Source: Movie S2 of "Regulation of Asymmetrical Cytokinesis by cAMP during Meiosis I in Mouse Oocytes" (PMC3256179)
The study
The authors raise cAMP signalling in denuded mouse (ICR) oocytes in culture, using dbcAMP (a membrane-permeable cAMP analogue), IBMX (blocks cAMP breakdown) or forskolin, and test what this does to the first meiotic division.

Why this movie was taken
It is one of the live recordings used to follow chromosomes and cell shape through meiosis I. The text links it to oocytes cultured 90 min in plain M16 medium until the germinal vesicle (nucleus) had broken down, then filmed in 0.6 mM dbcAMP or 1.0 mM IBMX; the caption does not say which drug this oocyte received. Red is Hoechst 33342 (DNA, chromosomes); grey is the differential interference contrast image. Single panel, 20x objective, several oocytes in view; the caption does not mark which one is meant. Images every 15 min; the clock at upper left (hours:minutes:seconds) runs from 0:00:46 to 18:00:46. No scale bar.

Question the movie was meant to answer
In a treated oocyte, where do the chromosomes lie over time, where does any cleavage furrow form, and what is the outcome of the division?

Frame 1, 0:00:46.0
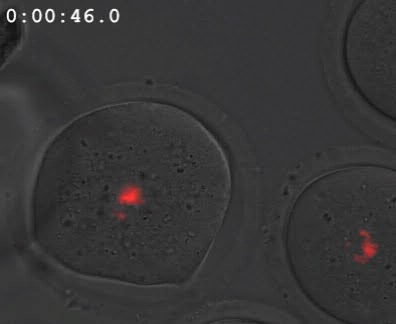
Each cell is a mouse oocyte inside its glycoprotein shell, the zona pellucida, at the start of the first meiotic division. In other work, high cAMP acting through PKA holds the oocyte in prophase arrest. When cAMP falls, CDK1–cyclin B becomes active, the germinal vesicle breaks down and the chromosomes condense. A spindle without centrioles then assembles near the centre, and an actin network carries it to the cortex. There, Ran-GTP signalling from the chromosomes helps build an actin cap and myosin ring, so anaphase cuts off a tiny polar body and the egg keeps nearly all its cytoplasm. Here cAMP signalling is raised after nuclear breakdown, which tests whether it disturbs spindle position or the asymmetry of the cut.

The fully visible oocyte has already passed nuclear breakdown: no germinal vesicle outline remains, and Hoechst shows condensed chromosomes in a compact central cluster, with a smaller mass just beside it. The neighbour's chromosomes form a looser arc, probably because they are still gathering or are seen from another angle. Neither cell shows a furrow or polar body, so both are probably in prometaphase. The first oocyte's outline is angular, but its cause is unclear, and with chromosomes still central this is not evidence of cytokinesis.

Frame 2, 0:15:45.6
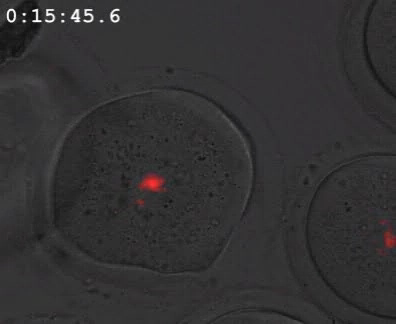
Both oocytes remain in what is probably prometaphase, and nothing in this quarter hour suggests that the spindle has started to travel. The whole field shifted together, as stage drift would do. Measured against its own cortex, the first oocyte's main chromosome cluster is still near the centre, and the smaller mass keeps almost the same distance from it. That mass has therefore not joined the main group. It is probably one or a few bivalents not yet gathered in, though it looks slightly fainter, which a small change in focus could explain.

This slow pace fits normal meiosis I: in other work, mouse oocytes spend several hours building a bipolar spindle and stable kinetochore attachments before migration, so the stillness cannot yet be attributed to raised cAMP. The neighbour's chromosomes also keep their loose arc. The first oocyte's angular outline persists, with a shallow dip in one side, but no furrow advances inward.

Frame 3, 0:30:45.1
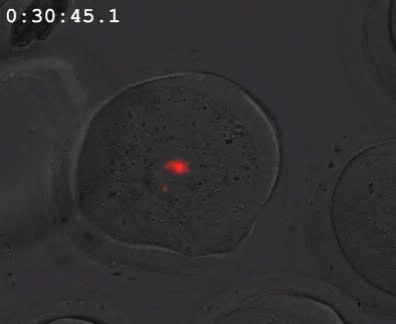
The first oocyte is probably still in prometaphase, with its chromosomes drawing into a tighter group. The main Hoechst mass has flattened from an irregular clump with ragged edges into a smoother, short bar. This would fit bivalents being gathered by a forming spindle, although a slight tilt or focus change could give the same look, and the spindle itself is unlabelled. The small separate mass has not joined; it is fainter and, if anything, slightly farther away.

The field drifted again, but relative to its own cortex the main cluster remains central, so migration has not begun. The drift has also carried the neighbour's chromosomes out of view, so only this oocyte can be followed for now.

Its cortex now has a sharper notch on the side facing the neighbour, next to a rounded bulge. This may reflect local cortical contraction or loss of tension. With the chromosomes still in one central group, it is unlikely to be an anaphase furrow.

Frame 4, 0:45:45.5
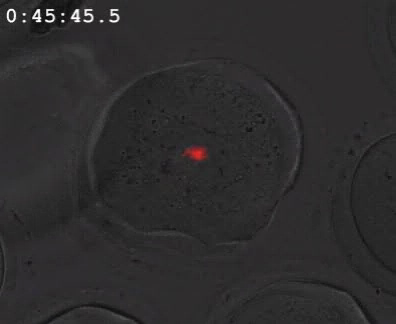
The first oocyte still looks to be in prometaphase, with its main chromosome group held at the cell centre. The stage drifted again, but measured against the cortex the group has not moved, so neither migration nor anaphase has begun. The group remains a single mass, now drawn to a point at one end. A bivalent may be trailing there while the spindle gathers the rest, though a small tilt could look the same.

The separate small mass is no longer visible. It could have joined the main group, but it had been fading without moving closer, so it more probably left the focal plane. Later frames must decide whether a chromosome remains unattached.

The cortical dip on the underside has deepened, so the bulge between it and the notch is better defined. The two indentations lie far from the chromosomes and do not cut across the cell. They probably reflect uneven cortical tension or local shrinkage rather than cytokinesis; whether raised cAMP contributes cannot be told here.

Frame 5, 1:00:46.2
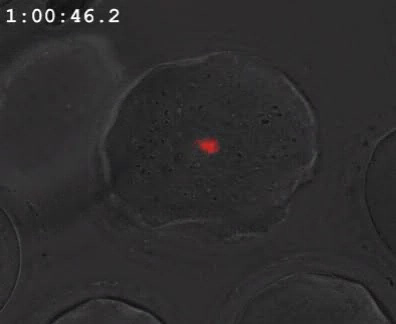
The oocyte is still probably in prometaphase, about two and a half hours or more into culture, and its chromosomes have not started toward the cortex. Once the stage drift is discounted, the Hoechst mass still sits at the cell centre. It keeps nearly the same size, and its tapered end points the same way as before. A shape that persists across two frames makes a passing tilt less likely and fits a bivalent or two trailing at the edge of the group. The separate small mass has not reappeared, so whether it joined or lies out of focus remains open.

The cortex is changing more than the chromosomes: shallow bends now also mark the formerly smooth upper and lateral margins, and the notched side looks scalloped. Such scattered deformation argues against a cleavage furrow, which would form one focused band. It may reflect low or uneven cortical tension; in other work, cortical tension drops in mouse oocytes during meiosis I (PMC7125192). The oocyte's profile has not become smaller since the start, so shrinkage is less likely, and a contribution from raised cAMP cannot be judged.

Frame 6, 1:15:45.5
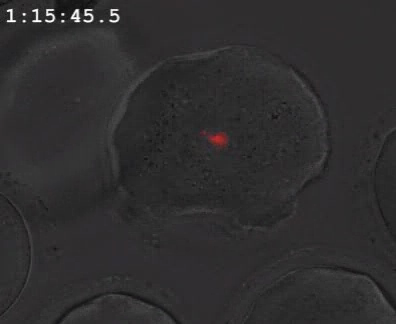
The oocyte is probably still in prometaphase, and its spindle has not yet gathered every chromosome into one stable group. The pointed end of the Hoechst mass has become a small, faint spot almost detached from a rounder main cluster, on the same side where the taper lay. This strengthens the idea of a trailing bivalent, perhaps drifting poleward on an unstable kinetochore attachment. The cytoplasmic granules look different too, so a small focus change could have helped resolve the gap. Whether this is the mass lost earlier cannot be told.

The spot is too small and too close for anaphase, which would split the DNA into two comparable sets. Corrected for drift, the main cluster remains central, so migration has not begun.

The underside cortex has flattened slightly further inward, leaving the neighbouring lobe more prominent. No opposing ingrowth meets it, so this still looks like uneven cortical tension rather than a cleavage furrow.

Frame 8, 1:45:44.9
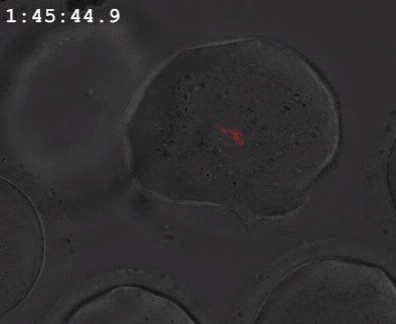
The oocyte is probably still in prometaphase, with its bivalents spread along the forming spindle and not yet lined up on a plate. The Hoechst mass stayed compact for the first quarter hour, then appeared as a ragged, slanting band about a third longer, whose tapered arm reaches toward where the faint spot lay. The bivalents may have loosened as kinetochore attachments were being corrected. However, the Hoechst signal also fell by roughly half while the cytoplasmic granules stayed about equally sharp, so part of the DNA has probably left the focal plane and the band may show only a slice of the group. The arm suggests that the spot was a trailing bivalent close to the group, not one lost from it.

The DNA has not split into two sets and remains near the cell centre, so neither anaphase nor migration is evident.

The cortex has smoothed: the scalloped lobe is rounder and the underside straighter, though the notch between them persists. With the chromosomes still in one central group, such relaxing, shifting contours fit changing cortical tension better than a cleavage furrow.

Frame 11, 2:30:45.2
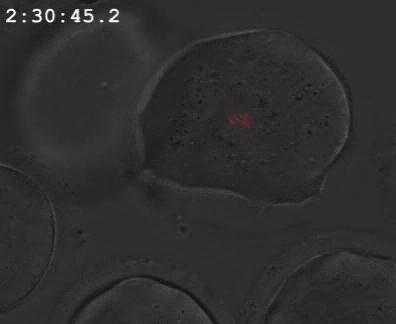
The oocyte is probably still in prometaphase, about four hours into culture, with its bivalents changing places on the spindle. The slanting Hoechst arm first drew into a short bar, then loosened, and the DNA now appears as two unequal lobes with a faint, patchy link. In other work, mouse bivalents arrange as a belt around the early spindle; an optical section through such a ring could show two lobes. The intermediate loosening came with dimmer signal, so focus may contribute.

Early anaphase is the alternative, but the DNA spans no more than the earlier band, the gap is small and no furrow lies between the lobes. In other work, anaphase usually comes hours later. Growing separation would change this reading.

Corrected for drift, the chromosomes remain central, so neither migration nor a cAMP effect on it can be judged yet. The underside notch has become shallower and its lobe flatter, again suggesting local cortical relaxation rather than constriction.

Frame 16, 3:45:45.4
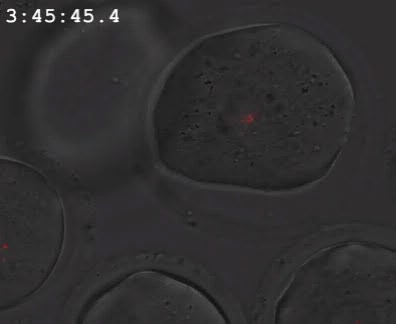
The oocyte is still in prometaphase or nearing metaphase I, more than five hours into culture, and it has not begun anaphase. Its two DNA lobes did not move apart: they loosened into three small clusters around a gap, dimmed, then reappeared as one compact group with a faint smear beside it. Two separating chromosome sets would not regroup like this. The three clusters support the earlier idea of bivalents arranged in a belt around the spindle, which probably then tightened or turned relative to the optical section. Because the signal faded midway, some DNA may lie out of focus, so full congression is not established.

The chromosomes remain near the cell centre, with no sign of migration. In other work, migration often comes later, so a cAMP effect still cannot be judged.

The cortex has lost its notch and lobe, mostly within half an hour, and the oocyte is rounder. Reversal alone would not exclude a furrow, since true cleavage furrows regress in some oocytes of this study. But these dents came and went while the chromosomes stayed in one unseparated group, so they were probably not cytokinesis. Tension probably evened out; the oocyte's profile did not enlarge, so swelling is a weaker explanation.

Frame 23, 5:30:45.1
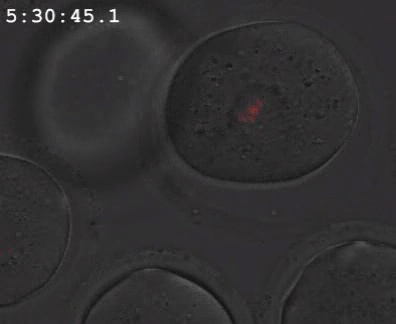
The oocyte is probably nearing metaphase I, about seven hours into culture, with its bivalents gathering into a plate-like band. The compact Hoechst group first spread into a faint, wider smear and a loose arc, then by 5:00 drew into a slanting band. It kinked briefly but remains one continuous group. This fits bivalents oscillating around the spindle equator as their kinetochore attachments stabilise, though the spindle is unlabelled. The earlier tight cluster was probably only part of the DNA in focus, so its small size should not be read as tightening of the chromosome belt.

The band has not split, so anaphase has not begun. Measured against the cortex, it remains near the centre, with no clear migration. In other work, migration often starts around this stage, so a lasting central position would become more telling about raised cAMP.

The cortex has lost its remaining corners and flat underside, leaving a smooth oval. Tension has probably become more even, and no furrow is present.

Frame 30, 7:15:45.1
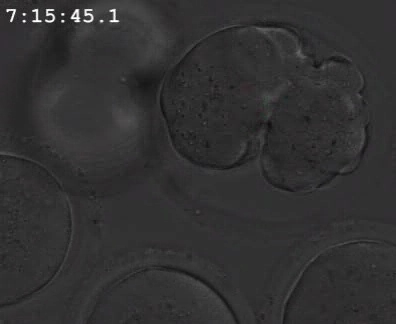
The oocyte has entered anaphase I without its chromosomes reaching the cortex, so it is cutting through its middle instead of pinching off a small polar body. The Hoechst band stayed single until 6:30, only about an eighth of the cell's radius off centre. By 6:45 it had split into two sets, lying apart roughly at right angles to the former plate; one was dimmer, probably partly out of focus. Within 15 minutes a notch formed on the underside cortex. By 7:15 it had become a deep cleft, with a weaker indentation opposite, between lobes of similar size. Unlike the earlier dents, this furrow follows chromosome separation, as expected if the spindle midzone activates RhoA and actomyosin. However, the cleft is not square to the line that joined the two sets at 6:45, so the spindle has yet to turn or the furrow began off its equator. In other work, spindles that complete anaphase at the oocyte centre give near-symmetrical cleavage, and furrows then start from two sides (PMC6168559).

The outer cortex of one lobe now bulges in blebs, probably because contraction raises pressure against weak cortex. The Hoechst signal is nearly lost, probably through focus, so delivery of one set to each lobe is unconfirmed. The blurred neighbour also constricts near its middle, first visible at 7:15. Raised cAMP has not blocked anaphase and may have impaired migration, but no untreated control is shown. The cut is not yet complete.

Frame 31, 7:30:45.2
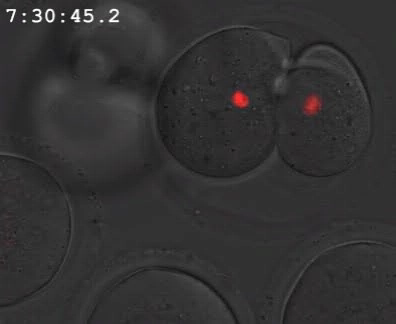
The oocyte has nearly or fully completed a near-symmetric first division, with one chromosome set in each daughter. The deep cleft has become a closed boundary running most of the way between two rounded cells, and Hoechst now shows a compact mass of comparable size in each. This settles the delivery left open at 7:15, when the DNA was out of focus. The line joining the two sets has swung by about 45° since 6:45 and now meets the boundary almost squarely, so the spindle probably turned to line up with the furrow as it closed. In meiosis II of other mouse oocytes, furrow ingression is one of the forces behind spindle rotation (PMC8448345). One daughter is somewhat larger, but neither resembles a small polar body. Both masses sit on the furrow side of their cell's centre, as expected when a central spindle is cut at its midzone. Abscission cannot be judged, because a midbody would not be resolved here.

The blebs have gone within 15 minutes, probably because pressure fell as ingression ended and the cortex re-formed. A smooth, granule-free crescent remains on the smaller daughter, perhaps one broad bleb still retracting, and small rounded bodies lie at the cleft, possibly membrane fragments. The blurred neighbour also appears split into two large parts, with a small round body at its cleft.

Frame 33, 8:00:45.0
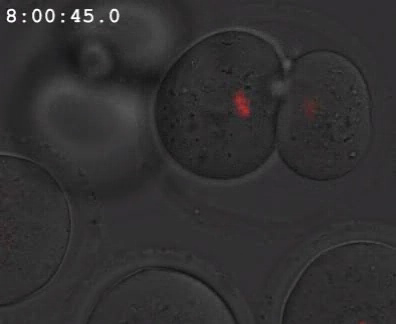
The two daughters have held their division for half an hour and are relaxing against each other, so cytokinesis has been stable so far. By 7:45 the smaller daughter's clear crescent had vanished and the larger one's corner beside the cleft had rounded off. This supports the idea that the crescent was a retracting bleb, with cortical actomyosin probably rebuilt beneath it. The boundary has not regressed, though an open midbody bridge cannot be excluded.

In the larger daughter, the compact Hoechst mass lengthened by 8:00 into a short bar roughly parallel to the boundary. In other work, mouse oocytes pass from anaphase I into meiosis II without forming a nucleus, so this is probably early reorganisation on a second spindle, although tilt could contribute. The smaller daughter's DNA grew diffuse, then dim. It may have left focus or be loosening, and decondensation cannot be concluded.

The blurred neighbour also remains in two large parts.

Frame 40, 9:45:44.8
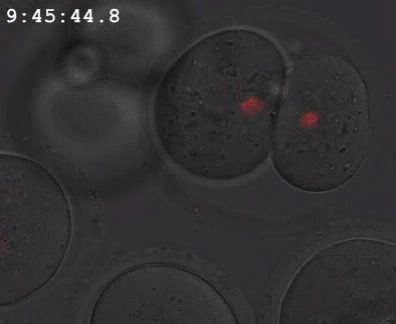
Both daughters have probably entered meiosis II without forming a nucleus, each reorganising its chromosomes on its own new spindle. By 8:15 the larger daughter's Hoechst bar had loosened into a longer, broken row of clumps, and the smaller's was faint and scattered. From 8:45 the larger held a compact oval, now lying across its earlier axis, while the smaller's DNA gathered from a diffuse patch into a bright, compact mass by 9:45. Focus may exaggerate the brightening, but the same loosen-then-gather sequence in both cells fits dyads being captured and congressing. The return of the smaller's compact mass argues against lasting decondensation.

The near-equal cut probably left each daughter with enough cytoplasm and CDK1 activity to do this. The larger's DNA has moved about a third closer to the boundary since 7:30, perhaps drawn toward cortex, though the whole shift is only about a tenth of the cell's width.

The boundary has not regressed. The smaller daughter slid slightly along it, carrying its DNA, which suggests the two cells are not held rigidly together.

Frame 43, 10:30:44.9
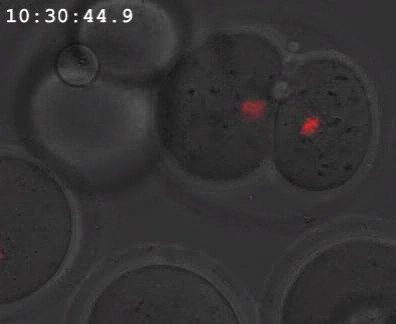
The smaller daughter is probably lining up its chromosomes on a metaphase II plate. Its Hoechst mass began to lengthen by 10:00, and by 10:15 it was a brighter, narrow bar lying obliquely to the boundary between the two cells, a shape it keeps at 10:30. The focal plane jumped only at 10:30, so that jump did not create the bar, though a turn of the spindle could have brought an existing plate edge-on. The larger daughter's DNA stays a broad, softer oval; it may be a plate seen at an angle or slightly out of focus, so a lag between the cells cannot be claimed.

Neither DNA mass has split or clearly moved toward the cortex. In other work, Emi2 keeps the APC/C inhibited and holds eggs at metaphase II, but 45 minutes is too short to show arrest.

The division still holds. The smaller daughter looks rounder and better separated, but the new focal plane explains much of this. It also sharpens small rounded bodies at the cleft, probably membrane or cytoplasmic fragments, with no Hoechst signal in them. In the neighbour it brings into focus a smooth round body between the two large parts, about a quarter of an oocyte's diameter. That is a size a polar body could have, but no Hoechst signal shows in it, so it may be a cytoplasmic fragment.

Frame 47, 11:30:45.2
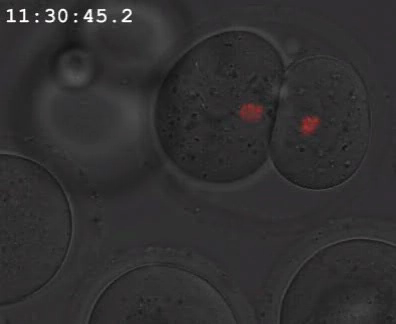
Both daughters are probably holding in meiosis II, in or near metaphase: neither Hoechst mass has split or moved clearly toward the cortex over this hour, about four and three-quarter hours after anaphase I began. Arrest by Emi2 would fit, but a slow prometaphase would look much the same.

The smaller daughter's chromosomes keep the length and slant of the bar seen at 10:30, but they have dimmed, and by 11:30 the bar has broadened by about a third into a lobed clump. The spindle may have turned slightly so the plate is seen more obliquely, or some dyads may have slipped out of line; the focus shift at 10:45 could contribute, so a settled plate is less certain than I suggested. The smooth, granule-poor zone around this DNA is probably where an unlabelled spindle excludes organelles. The larger daughter's DNA stays a broad, clumpy oval near the boundary.

The two cells remain pressed together along a continuous, gently curved contact, so the near-symmetric division has now held for about four hours.

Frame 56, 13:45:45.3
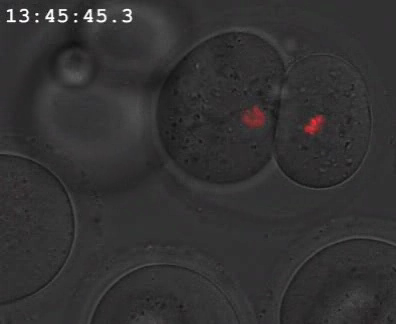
Both daughters now look held at metaphase II: seven hours after anaphase I began, neither chromosome set has split or spread into a nucleus. In other work, Emi2 inhibition of the APC/C keeps cyclin B and securin intact at this stage, and so long a hold fits that better than a slow prometaphase, though an unresolved spindle checkpoint could look similar.

The smaller daughter's dyads had narrowed again by 11:45 into a short oblique bar near the cell centre, which loosens and tightens slightly but keeps its direction, as a plate seen near edge-on would. The larger daughter's broad oval has become a rounded, clumpy ring, with a dimmer centre clearest around 13:00. This is probably a plate viewed along its spindle axis, with dyads arranged around the central microtubules. The two cells' different DNA shapes may therefore reflect spindle orientation rather than different stages, although a prometaphase belt could also form a ring.

The larger daughter's chromosomes are not central: they lie about a fifth of the cell's width from the contact boundary, compared with about a third just after division. The cortex may be drawing them slowly, but flow or drift of the cytoplasm would look the same.

The boundary remains intact, so the near-symmetric division persists without regression.

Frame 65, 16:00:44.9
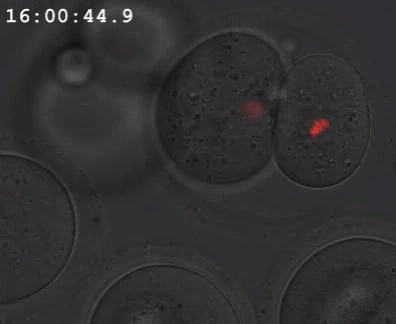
Both daughters still appear held in metaphase II, more than nine hours after anaphase I began, as neither has separated its chromatids or started a second cut. The smaller daughter's dyads remain a compact oblique bar near the cell centre. It steepened slightly, then tipped back by 15:30, so its spindle is probably rocking a little without a lasting turn. So long a hold adds weight to Emi2-type arrest, though no cell-cycle protein is reported here.

The larger daughter's DNA has changed more in appearance: its ring lost its clumps and dim centre by 15:00, leaving a faint, smooth disc that lies slightly farther along the boundary. The disc has not grown and no nuclear outline surrounds it, so the chromosomes have more probably left the focal plane than decondensed. The spindle may have shifted in depth, perhaps toward cortex above or below, but this view cannot show that.

The two cells keep their near-equal sizes and closed boundary.

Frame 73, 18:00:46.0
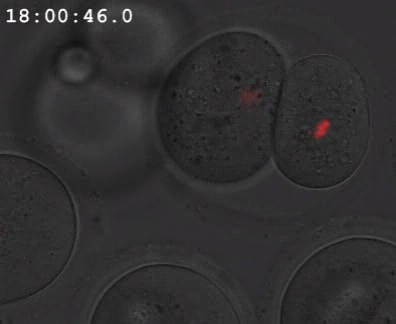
Both daughters end the recording still apparently held in metaphase II, more than eleven hours after anaphase I began: neither has separated its chromatids, cut again or formed a visible nucleus. The smaller daughter's dyads tightened into a narrow bar by 17:00, as on a well-aligned plate seen edge-on. The bar then steepened slightly, and from 17:45 a faint speck sits beside it, just separate by 18:00. This may be a dyad slipping off the plate as attachments weaken in a long-held egg, but a focus shift could have revealed it. One tiny speck is not anaphase.

The larger daughter's DNA, still dim, crept steadily along the boundary by about a tenth of the cell's width without nearing it. The spindle or surrounding cytoplasm probably drifted, so this is not migration to the contact cortex.

The near-equal division lasted over ten hours. Midcell chromosomes at anaphase therefore probably misplaced the furrow, though linking this to raised cAMP needs untreated controls.

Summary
Meiosis I normally moves the spindle to the cortex, so anaphase cuts off a tiny polar body and the egg keeps nearly all its cytoplasm. Here the followed oocyte, past nuclear breakdown at 0:00, divided from a central position. Until about 5:00 its chromosomes shifted between clusters, arcs and bands, probably as bivalents gathered on an unlabelled spindle; focus changes contributed. Its early cortical dents disappeared by 3:45, while the DNA was still one group, so they were probably not furrows. A plate-like band lay near the centre by 5:30 and stayed single until 6:30. By 6:45 it had split into two sets. A furrow was deep by 7:15, and by 7:30 two large daughters, one somewhat larger, each held a chromosome mass. The line joining the sets swung by about 45° between 6:45 and 7:30, ending nearly square to the boundary. From 8:00 to 10:30 both chromosome sets loosened and regathered without visible nuclei, probably on meiosis II spindles. Both then apparently stayed in metaphase II until 18:00, with the boundary intact.

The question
For this oocyte the movie clearly shows chromosome position, furrow placement and outcome. The chromosomes stayed near the cell centre to anaphase (about an eighth of the radius off centre at 6:30), the furrow cut through the middle (7:00–7:15), and two near-equal daughters, each with DNA, resulted (7:30) and persisted (10:30, 18:00). In Movie S1, of an oocyte completing normal meiosis I, the chromosomes were about 0.3 of the radius off centre at 6:30 and 0.6 at 12:15, and a small polar body formed by 13:30. The likely explanation is that failed or insufficient spindle migration left the midzone directing a central cut, as happens in other work when spindles complete anaphase at the oocyte centre (PMC6168559). Because this oocyte divided over six hours earlier than the one in S1, anaphase arriving before migration is another possibility, although an oocyte beside the one in S1 formed a small body at its cortex, probably a polar body, by 8:45. The movie only partly answers what the treatment does: the drug is unspecified, spindle and actin are unlabelled, the field holds no untreated control, and a single focal plane could miss movement in depth. Anaphase itself was not blocked.

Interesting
First, the smaller daughter's chromosomes stayed near its centre for over seven hours of apparent metaphase II, while the larger's came to about a fifth of its cell's width from the contact boundary by 13:45, then drew back slightly. Without early cortical contact, the actin forces that hold metaphase II spindles at the cortex may never engage fully. Confidence is moderate, given the single plane. In other work, similar two-cell-like metaphase II oocytes made with DMSO extruded a second polar body from each half after sperm injection (PMC4074394), so a central spindle need not stay central. Three-dimensional imaging of tubulin and actin, then strontium activation, would test this here.

Second, the cortex was scalloped early, smoothed by 3:45, then blebbed on one lobe at 7:15 and recovered by 7:30. Changing cortical tension or weak membrane attachment is possible, but so is osmotic or handling stress; an oocyte beside the one in S1 also has an angular, wrinkled outline, so the early scalloping may not come from raised cAMP. Confidence is low. Micropipette aspiration and phospho-myosin and ezrin staining, with and without drug, could separate these.

Third, a blurred neighbour split into two large parts within about 15 minutes of the followed oocyte, leaving a small round body without visible Hoechst at its cleft, while other partly visible oocytes showed no division. In Movie S4 a similar central furrow regressed about three hours after forming, whereas this one held for over ten hours. Responses may vary with maturity or cAMP level, but confidence is low. Whole-oocyte tracking with a cAMP sensor would test this.

